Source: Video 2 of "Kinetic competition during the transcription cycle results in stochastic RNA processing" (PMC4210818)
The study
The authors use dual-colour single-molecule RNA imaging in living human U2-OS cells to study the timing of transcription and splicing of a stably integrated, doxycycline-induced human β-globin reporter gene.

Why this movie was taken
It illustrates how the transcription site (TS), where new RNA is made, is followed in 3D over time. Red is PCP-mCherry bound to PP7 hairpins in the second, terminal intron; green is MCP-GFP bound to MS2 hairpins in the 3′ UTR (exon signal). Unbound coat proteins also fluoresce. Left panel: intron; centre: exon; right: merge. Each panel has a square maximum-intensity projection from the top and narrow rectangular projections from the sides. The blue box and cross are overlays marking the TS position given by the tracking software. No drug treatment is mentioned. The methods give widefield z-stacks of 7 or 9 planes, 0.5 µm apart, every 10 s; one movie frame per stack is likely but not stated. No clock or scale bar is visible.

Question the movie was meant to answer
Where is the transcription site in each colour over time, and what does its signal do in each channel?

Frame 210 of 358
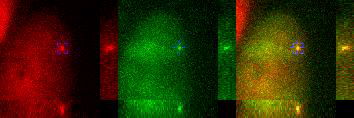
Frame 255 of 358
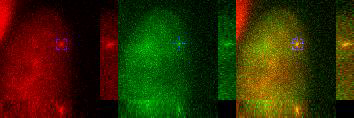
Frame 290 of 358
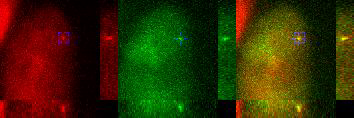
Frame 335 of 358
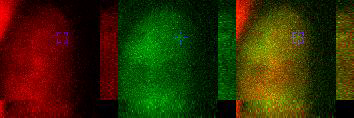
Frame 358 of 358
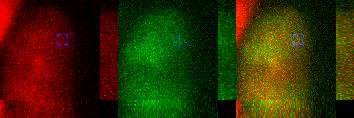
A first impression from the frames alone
As the gene clears, intron label leaves before exon label. In the frames, PCP-mCherry falls from about 300 and is near half by about 319, while MCP-GFP is still a clear focus at 317 and fades later, near 327. Known: splicing removes the PP7 intron, and cleavage and release remove the MS2 exon label. Inference: when few new transcripts arrive, the shared site acts like a run-off experiment, and the lag suggests that some RNAs lost their terminal intron while still held at the gene. A last group of polymerases that had already passed the intron would also shift exon label later, so part of the lag may be transit through the 3' end.

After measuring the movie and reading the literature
Intron label fades slightly before exon label
As this one gene site switches off, the red mark on the intron fades a little ahead of the green mark on the RNA's end, which fits both the gene's layout and the source paper's own finding that some RNAs are spliced before they leave.

The reporter carries PP7 hairpins in its last intron (red) and MS2 hairpins in the 3' UTR (green). The reader saw one site clear at the end of Video 2, red ahead of green, and proposed that some RNAs lost the intron while still held at the gene.

What was needed and not obtained comes first. The claim needs many clearing events, with and without splicing inhibition. I have one full event. Video 1 gave no clear mean lag over 21 falls, though that measure also missed the known order on rises. Splicing-inhibited site traces are not supplied. The half-time lag is about 57 s, with an interval that includes zero, and 13% of earlier windows show as large a gap.

The clearing is real. After removing duplicated frames, both colours fall to about a fifth to a third of plateau in the top and side views while control positions stay near zero. Nucleoplasmic red barely changes, and peaks stay inside the stack despite a one-plane shift. Red is below green at frames 303-308 and 315-320, but they match at 309-314 and 321-326 in the combined trace. On a smoothed track, top view only, green leads in all these windows that I remeasured. Three of three earlier partial falls also had exon later.

The early lag does not identify splicing. Polymerase needs about 60 s from PP7 to MS2, so red runs out first when starts fall. With the paper's rates, simulated lags are 30-40 s without splicing at the site and 50-60 s with it, overlapping widely for single events.

The tail is more informative. At frames 335-358 red is 0.22 and green 0.39. That ratio exceeds every earlier window, though the plain difference does not. Simulation reaches it in 8-13.5% of cases with pre-release splicing and 0.3-2.7% without. This favours the reader's idea, but it was tested post hoc, on one tail, assuming simple noise and no floor bias.

The source paper already reports this. Figure 1E shows intron lost before exon as splicing, then release. Because several RNAs overlap, about 12 red and 9 green per site, it uses correlation over about 2,000 transcripts, giving 13±5% pre-release splicing, abolished by spliceostatin A and by the U2AF1 mutant.

Verdict: a real clearing in one site with a modest, unproven exon delay, expected from transit plus the paper's known minority of pre-release splicing. Not new.

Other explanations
1. Some RNAs lose the intron while held at the gene (the reader's inference): contributes, about 60% likely, overlapping with the main explanation. FOR: known for this reporter (13±5% by slope, 15.9±3.2% by model); the tail ratio is reached in 8-13.5% of simulations with pre-release splicing against 0.3-2.7% without. AGAINST: even with splicing the tail is uncommon; the test was post hoc, assumes white noise and no floor bias; the plain gap is not unusual; the early lag cannot separate the two.
2. Chance exon/intron fluctuation, about 25%. FOR: 13% of earlier windows have as large a gap; green 1.36-1.5 against red 0.98-1.17 at frames 216-251. AGAINST: direction agrees in the 3 of 3 earlier falls measured, though three falls are few.
3. mCherry bleaching, under 5%: nucleoplasmic red is nearly steady while the spot falls more than fourfold.
4. Focus or chromatic effect, about 10% as a contributor: both colours shift about 1 plane as clearing starts, green and red offset by 1-2.7 pixels (about 0.5-1.4 planes), but peaks stay in the stack.
5. Overlay or display artefact, under 5%: side projections agree and controls are flat.

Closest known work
PMC4210818 (source, opened): same reporter and labels; reports intron-before-exon drop-off as pre-release splicing and measures its fraction with inhibitor, elongation and mutant controls. What is left: only that this individual clearing event is not discussed.
PMC10997330 (opened in passages): cites the source as 85% post-transcriptional splicing and shows RNA lingering near genes; its live imaging is single-colour MS2 on TFF1, so no intron-exon lag.
PMC3192812 (not opened; abstract): kinetic model of splicing on induction in yeast; no live single site.

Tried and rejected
Raw frame numbers as time: rejected, 58 duplicates. Main panel alone: gives a larger lag (146 s) than the combined trace. Whole-movie cross-correlation: peak at 0 lag and no clear forward shift before clearing, which does not support the lag. Video 1 alignment: no clear mean lag. First simulation crashed and was replaced. Bleaching, saturation and loss of focus as full explanations: rejected. Noise-chasing by the tracker as the cause of the tail: not supported by the smoothed-track recheck and six controls.

